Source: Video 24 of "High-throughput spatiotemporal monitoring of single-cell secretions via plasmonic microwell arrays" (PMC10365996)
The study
The authors place single cells in microwells on a gold nanohole sensor and image, without labels, the binding of released molecules to the surface around each cell.

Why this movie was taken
It applies the method to human blood. Memory B cells in a healthy donor's blood mononuclear cells were stimulated for 5 days with R848 and IL-2; antibody-secreting cells (ASCs) were sorted and seeded singly. The sensor is presumably coated with protein A/G, as in the paper's IgG assay. This is a computed map, not a direct picture of the cell (Video 23 is the optical movie). Colour (0 to 4000, dark blue to dark red) is the change in transmitted light since the first frame, after background correction, and reports material bound to the surface. Positions the cell has occupied are masked out. The dotted circle is not explained; it may be the well border or the analysis region. One panel; printed clock 0 to 360 min, 37 frames, about 10 min apart. No scale bar.

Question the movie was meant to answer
Does surface-bound signal appear around this cell, and if so when, where and how is it distributed over time?

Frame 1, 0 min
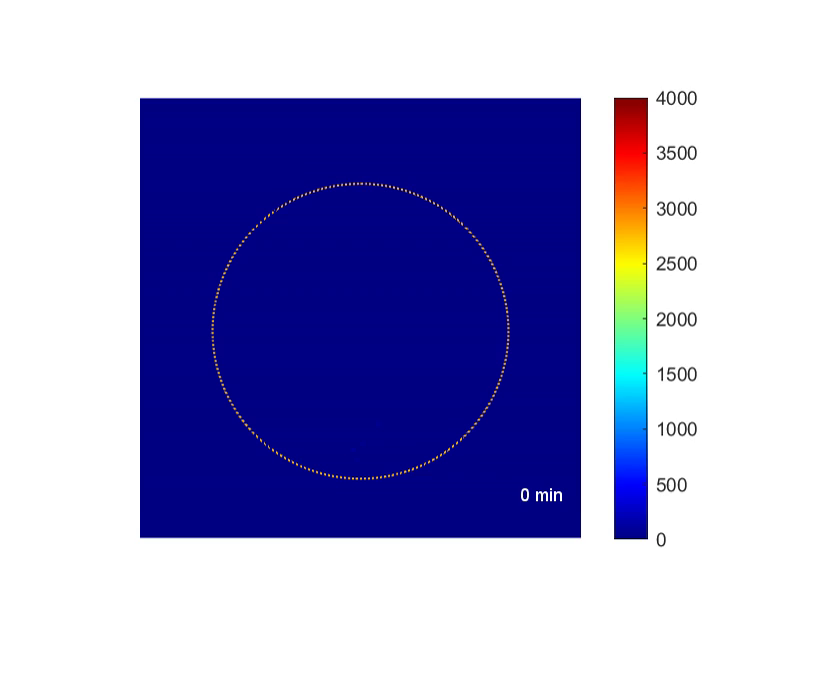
The system is a single human antibody-secreting cell, sitting alone on a gold nanohole surface. It descends from a memory B cell that R848, a TLR7/8 agonist, and IL-2 drove to divide and differentiate over five days. Such plasmablasts are known to expand their endoplasmic reticulum, assemble immunoglobulin there, and export it through the Golgi in a continuous stream of vesicles, often at hundreds to thousands of molecules per second. Once released, IgG diffuses across a microwell in seconds to minutes, but where protein A/G (presumably the coating here) captures it by its Fc region, it should accumulate close to its source. Each bound molecule raises the local refractive index and shifts light transmission, so the map acts as a running total of captured material rather than an instantaneous secretion rate. The experiment asks whether this cell secretes, how soon, and whether deposits spread evenly or favour one side.

At 0 min the surface reads essentially zero everywhere, inside and outside the dotted circle. This is the reference from which change is measured, so it cannot show that the cell is silent; antibody bound earlier would be subtracted. The cell itself is masked, and a few barely detectable specks near the circle's edge are too weak to interpret as secretion.

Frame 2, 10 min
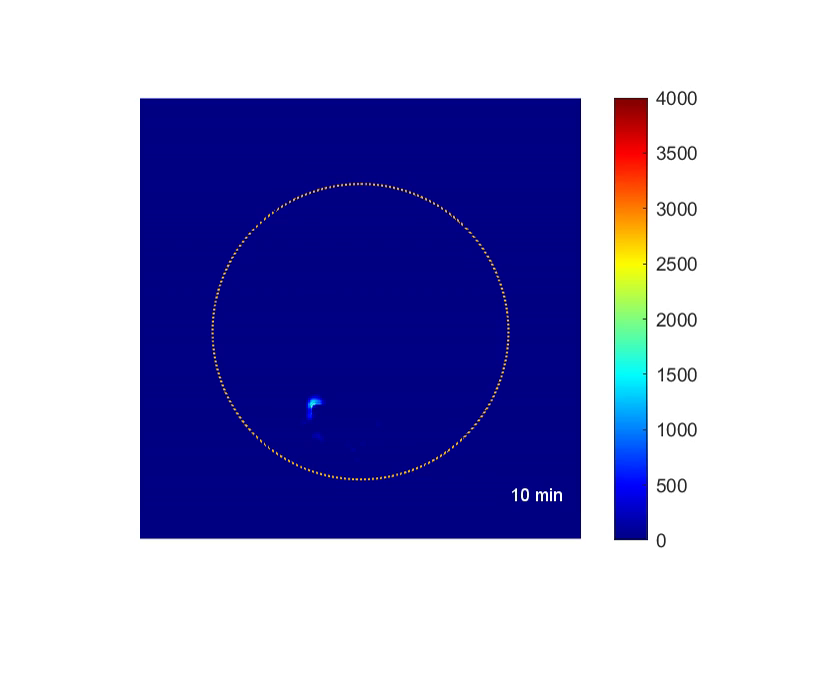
Within the first 10 minutes the ASC is probably pushing out one pole, and material registers on the sensor just there. A bent patch reaching roughly 1,300-1,700 wraps one corner of the masked area, with a much weaker spot across it, while the rest of the surface stays near zero. The matching optical movie shows an elongated cell lying between the two spots, with a pointed pole at the patch. The edge of that pole advances over these same minutes, while most of the border hardly moves.

Membrane and cytoplasm entering the sensor's shallow field would raise the signal exactly where the pole advances, so contact explains this first patch most simply; focus also softened slightly, which can alter a cell's edge. Secreted IgG could still contribute. An ASC that arrived with its secretory pathway running should begin loading the coating at once, and capture close to the source would also be confined. Captured antibody should persist and build up; a cell edge can move or vanish. One time point cannot separate these or establish polarised secretion.

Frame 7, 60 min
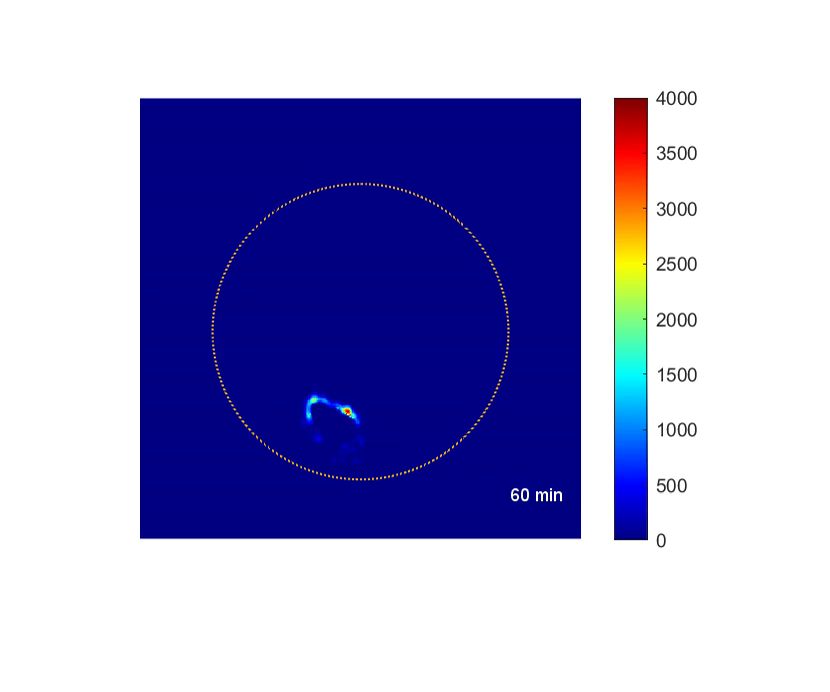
The ASC is spreading along one pole and one flank, and surface signal has grown along just those parts of its border. The deposit at the pole reached about 2,000 by 20 min, dipped to about 1,650 at 30 and has stayed near 2,000 since. A second site on the flank, near 700 at 20-30 min, jumped to about 2,300 at 40 and 3,500 by 60 min, joining the first in an arc. In the matching optical movie the pole lengthens and this flank moves outward over the same period, while the opposite side stays still; that side has gained only weak spots.

This match makes membrane contact a strong explanation for where signal appears. IgG released under or beside the advancing edge could be captured there too, and the persistence of both sites allows some of it. Simple saturation of the coating fits poorly, since the second site exceeds the first, unless capture capacity varies locally. The surface farther away remains near zero, so what is detected is local and asymmetric.

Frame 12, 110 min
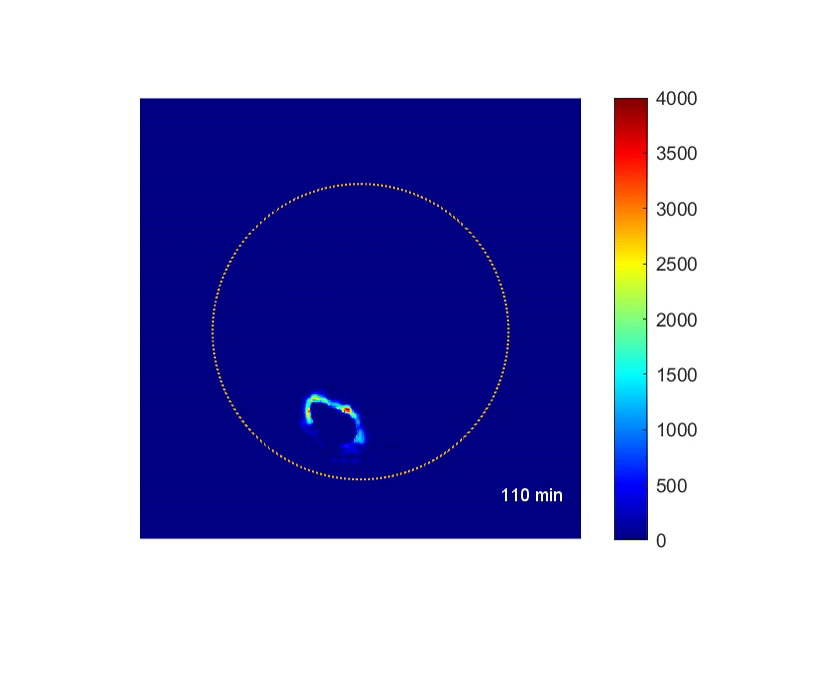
The ASC's spreading edge now carries signal around more of its border, with the brightest part rising and falling as the edge moves. The pole and the adjoining limb climbed from about 1,500-2,000 to 2,500-3,000 at their peaks by 100-110 min. From about 90 min a new site grew farther along the flank beyond the second deposit, reaching about 1,250 and lengthening the arc. Total signal around the cell nearly doubled from 60 to 100 min, then eased by about 8%.

The strongest spot swelled at 100 min and shrank by 110. The optical movie shows that stretch of the cell's edge bulging outward slightly at 100 min and easing back by 110, so this swing probably reports membrane pressing on the surface. Tightly captured antibody should not leave so quickly. The slower gain at several sites would suit cumulative IgG capture, but the cell is also spreading there, so the two cannot be told apart. The side toward the well wall still has little signal and the distant surface stays near zero.

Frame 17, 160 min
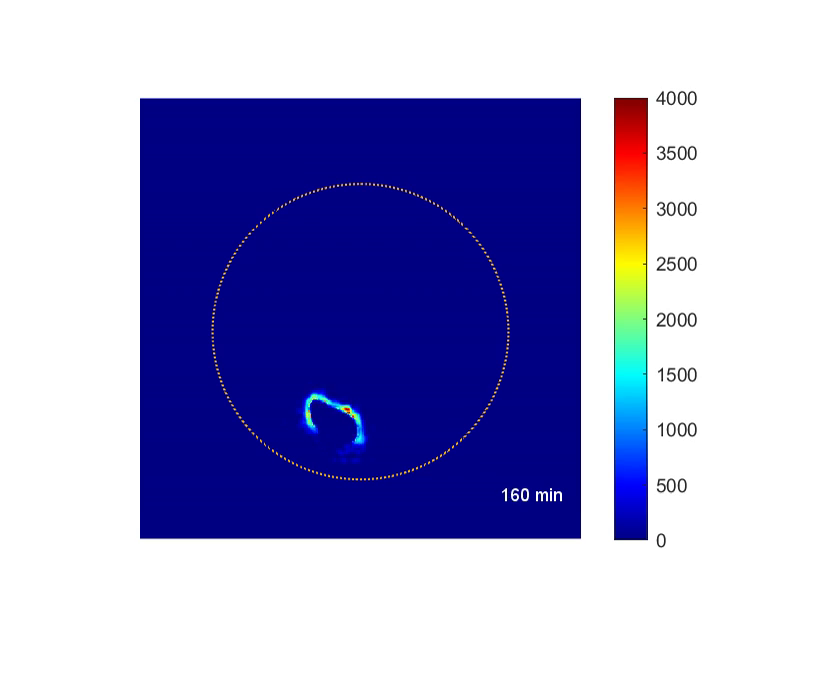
The ASC's border signal is gaining little overall while its bright points shift from place to place, as a flexing, slowly spreading edge would make them do. Total signal rose only about 14% in these 50 minutes. The flank between the second and third sites strengthened from roughly 1,000-1,300 to 1,500-2,000, and the opposite limb lengthened a little by 160 min. Both are compatible with some local IgG capture.

The strongest site fell to about 2,100 at 120 min, the peak lay farther along the flank at 140 min, and the original site was above 3,500 again by 150-160 min. Tightly captured antibody should not come and go like this, so the cell's edge is probably pressing and lifting beside the mask. The pole's signal also slipped back from about 2,300 to under 2,000.

If the coating beside the cell were saturated, ongoing secretion should push a capture front outward. On a similar sensor, IgM from single hybridoma cells spread from about 10 µm at 2 h to 30 µm at 6 h (PMC12021086). No such front appears here so far, so slow net capture or a large membrane contribution is more likely.

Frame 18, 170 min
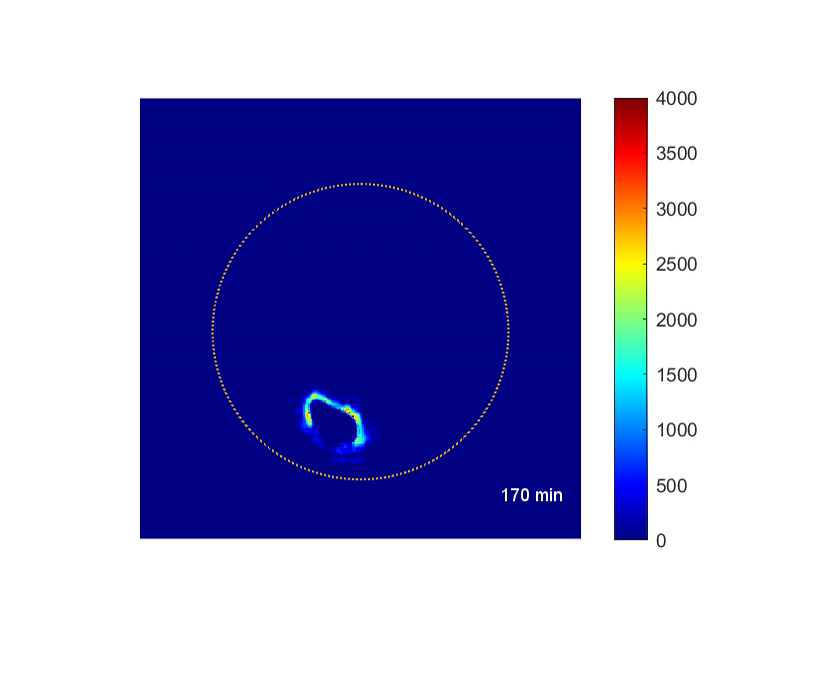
The ASC's outline hardly moves in these 10 minutes, yet weak signal appears along much of its quiet side and in patches beyond both flanks, nearly completing a ring. The quiet band reaches about 300-600, and the third site's end rose from about 1,500 to 1,900. Signal beyond the ring roughly tripled in this single step, on several sides at once, and part of it sits as separate spots with a darker strip between them and the cell.

IgG diffusing past the best-loaded coating should widen the ring smoothly and gradually. A simultaneous rise in detached patches fits better with a change in the optics or background level around the cell, so it is poor evidence for outward spread. The band next to the cell could include captured IgG or membrane newly touching down on that side.

Not everything brightened: the strongest site dropped from above 3,500 to about 2,700, and the inward-curving tip of the opposite limb faded. Local lifting of membrane, or newly masked positions, could explain that better than antibody leaving the coating. The ring remains strongly lopsided.

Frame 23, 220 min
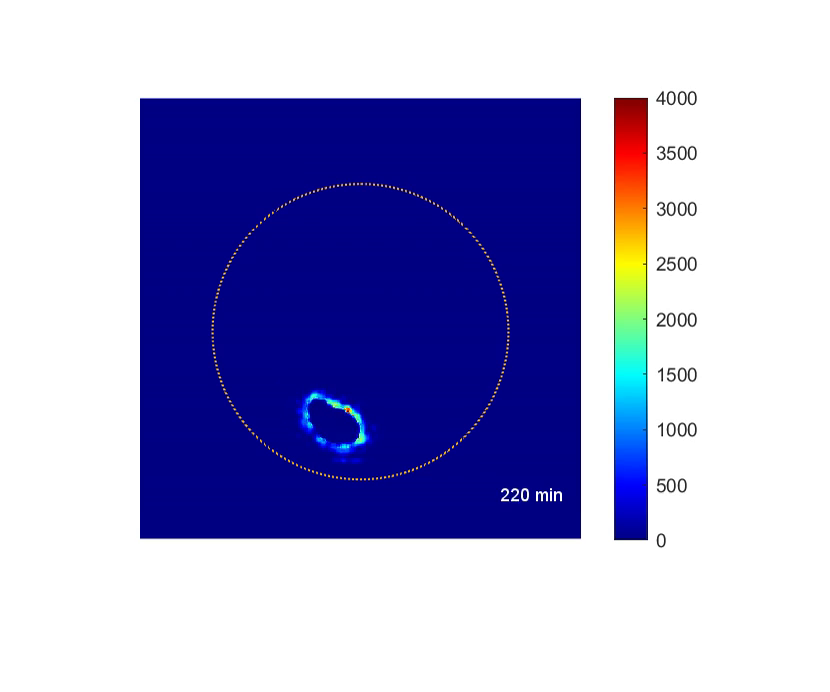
The ASC draws back one flank and shifts toward its formerly quiet side, and the surface signal moves with it. The flank between the second and third sites surged above 3,000 by 180-190 min, as the cell's edge advanced there, then fell to about 1,700 by 200 min. The optical movie shows that flank and the pole withdrawing at 200 min, with the cell's dark outline shrinking by about 8%, while the edge on the quiet side moves outward. The quiet side's signal rose over the same step, from about 600 to 1,200, and reached about 1,400-1,700 in patches by 210-220 min. The loss and gain therefore follow the cell's edge, and membrane contact probably dominates both.

The opposite limb peaked near 2,900 at 210 min and dropped to about 1,300 by 220. No clear retraction accompanies that drop; nearly the whole border dimmed in the same step, so changed contact or a shift in the optical baseline is likely. The cell's interior also became distinctly darker between 190 and 220 min, suggesting a broader change in its shape or attachment. The weak outer patches have not advanced, and the more even ring argues against a fixed secretory pole.

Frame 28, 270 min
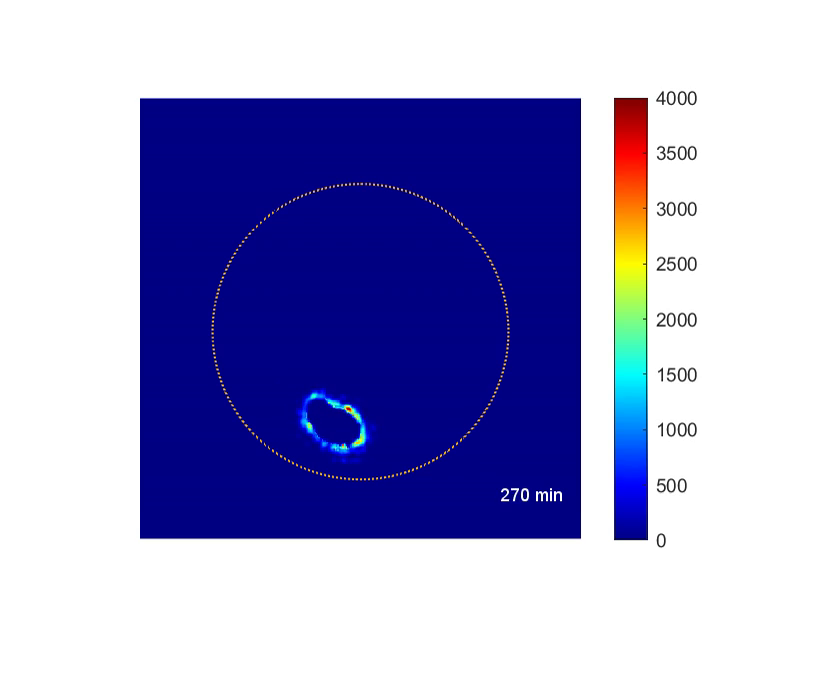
The ASC is settling: its outline stays in place, and the signal around it redistributes with little net gain. Total border signal ended only about 7% higher than at 220 min. The strongest site held its position and its size near 3,600-3,900 throughout, so material there persisted without visibly growing. The corner beside the once-quiet side rose from about 2,000 to 2,600. Persistence beside a nearly still edge fits captured IgG better than the earlier swings did, though membrane adhering firmly would look the same.

The formerly quiet side, facing the nearest part of the dotted circle, is less steady. Its patches brightened at 230 min and weakened by 240, but by 270 min a continuous band had closed the gap in the ring. The upper part of the opposite limb slipped from about 1,000 to 700-800 while its lower end strengthened. These changes no longer follow movements of the cell's outline closely, so they could come from contact beneath the edge, from IgG, or from optical variation.

The faint patches beyond the ring flickered without advancing, and the distant surface stays near zero. What is detected remains confined to the cell's border.

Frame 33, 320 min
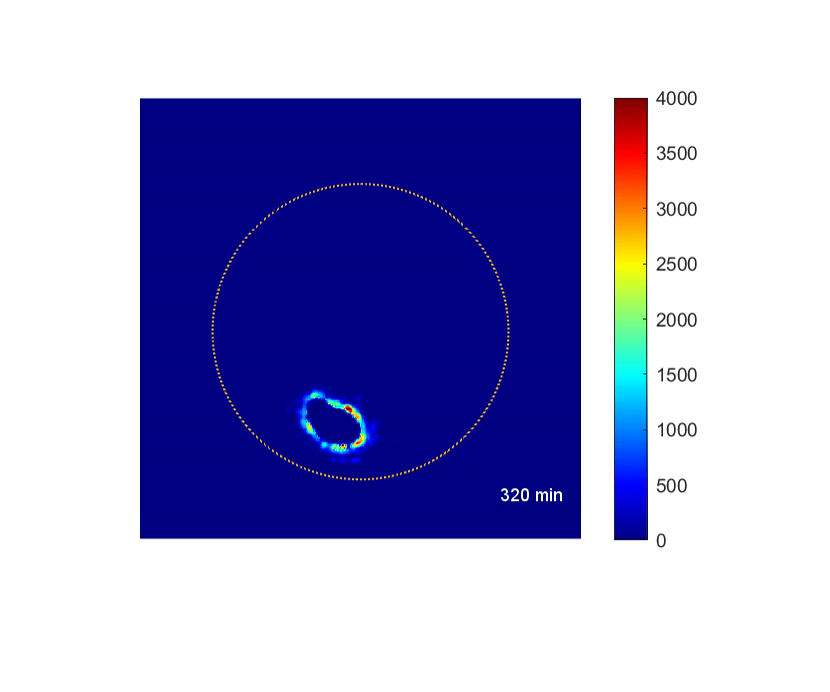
The ASC's border signal stays level for most of this interval and then rises around the whole cell at once. From 270 to 310 min the total wavered by about 10% without a lasting trend, even as the once-quiet side gained a bright point. Between 310 and 320 min every part of the border brightened together, raising the total by about 28%. The strongest site enlarged near 4,000, the flank beside it reached about 2,900, and the corner farther along about 3,300.

Slow, steady IgG capture should climb throughout, so this step fits it poorly. The cell's outline did not advance, so spreading does not explain it either. A burst of release could load all sides together, but weak patches beyond the ring, some separated from it by a darker strip, tripled in the same step. A change in optics, background level or the cell's height is therefore at least as likely.

No large local reversals like those before 220 min occurred, and the sites kept their places. Some captured antibody may well lie in this stable pattern, but the size of the late gain cannot be taken as a secretion rate. The outer patches are probably optical fringes from the cell's edge.

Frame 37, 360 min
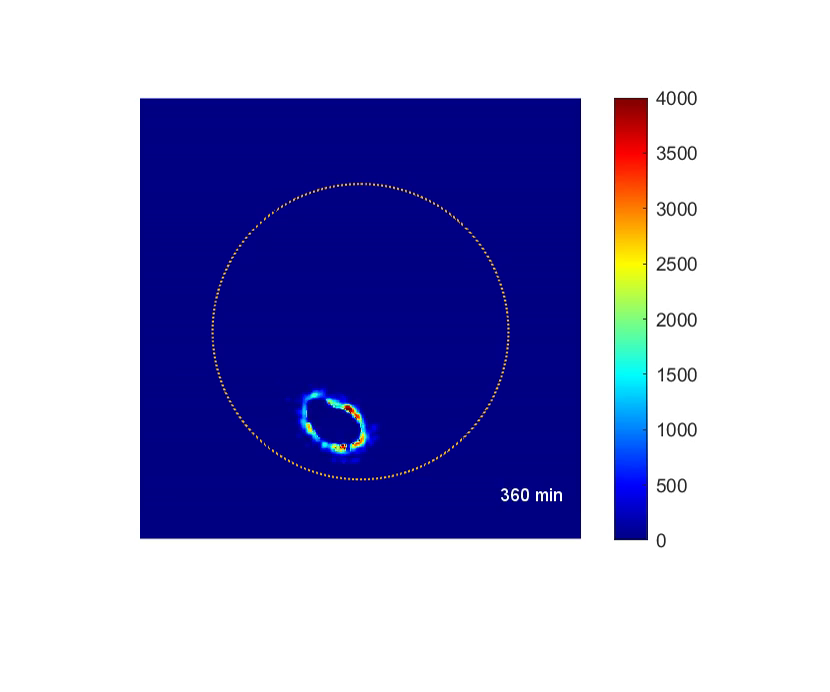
The ASC stays put with a slightly enlarging outline, and signal continues to build at sites already established. Total border signal rose about 10% from 320 to 360 min. The strongest site roughly doubled its brightest area at about 4,000, where the scale may hide further gain. The flank beside it rose from about 2,900 to 3,300, and the once-quiet side's bright point widened. The lower part of the opposite limb also strengthened, while the corner dimmed slightly at its peak. Local growth of this kind suits IgG capture, or a cell still flattening onto the surface.

The patches beyond the ring did not advance, as expected of optical fringes rather than diffusing IgG. The distant surface stays near zero, although background correction could hide a thin, even IgG layer.

Over six hours, signal appeared within 10 minutes, became a lopsided ring and stayed at the cell's border, while the optical outline of the cell grew by more than half. Until about 220 min, signal largely followed that moving edge. A non-secreting hybridoma cell in the same study left only brief, weak specks, but it stayed round and still, so it does not show what a spreading, silent cell would produce. A surface without capture protein would.

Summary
A human antibody-secreting cell exports immunoglobulin through the ER and Golgi; the sensor, presumably coated with protein A/G, should retain IgG near its source and sum it over time. Material registered beside this cell within 10 min, at a pole that the matching optical movie shows extending. By 60 min it formed an arc along the pole and one flank, peaking near 3,500. The arc lengthened, a weak band nearly closed it at 170 min, and a continuous ring was present by 270 min. Until about 220 min the signal largely followed the cell's edge: sites brightened where the edge advanced, and when one flank drew back at 200 min its signal roughly halved while the opposite side gained. Captured IgG should not leave that fast, so membrane contact probably dominates this phase. From 230 to 310 min total signal showed little lasting gain. It then rose by about 28% around the whole border in one 10-min step, and by another 10% to 360 min, when the strongest site was about 4,000. The cell stayed in one area while its outline grew by more than half, and the distant surface stayed near zero.

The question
Yes, signal appears around this cell, and the movie answers when, where and how it is distributed clearly. It is absent in the 0 min reference, present by 10 min, an asymmetric arc at 60 min, nearly a ring at 170 min, and a closed but uneven ring at 270 min. At 360 min it is strongest on one flank and on the side facing the nearest part of the well wall. It stays narrow and next to the masked cell. Whether it is secreted antibody is not settled: persistence at fixed sites supports capture, but the early signal follows the spreading edge, and the late step is too uniform and sudden to read as steady secretion. A non-secreting hybridoma cell in the study left almost no signal, which supports the assay, but it was round and still. An ASC from the second donor built a narrow ring without such sudden losses, which looks more like accumulation.

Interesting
1. Signal left one end of the cell and grew on the quiet side. Average signal at the pole and limb roughly halved from 170 to 270 min, while the quiet side's rose about two and a half times. The optical movie shows the pole and the other flank drawing back and the quiet side advancing at 200 min, so a shift in contact probably explains much of this. Whether the secretory face turned too is unknown. TIRF of membrane contact with a Golgi marker would test this.

2. Capture barely spread outward in six hours. The ring widened only slightly, whereas a secreting hybridoma in the same study built a smooth, broad halo that kept widening. Secretion here may be slow, or much of the ring may be membrane; background correction could also hide an even layer. I am fairly confident that membrane contributes. Brefeldin A, a coating without protein A/G, and endpoint anti-IgG staining would separate these.

3. Weak patches beyond the border recur at nearly the same places at 60, 170, 270 and 360 min, and jump together at 170 and 320 min. They are probably optical fringes, but fine protrusions or membrane left behind are possible. Confidence is moderate. Membrane dye, and a bead of similar size as a control, would test this.

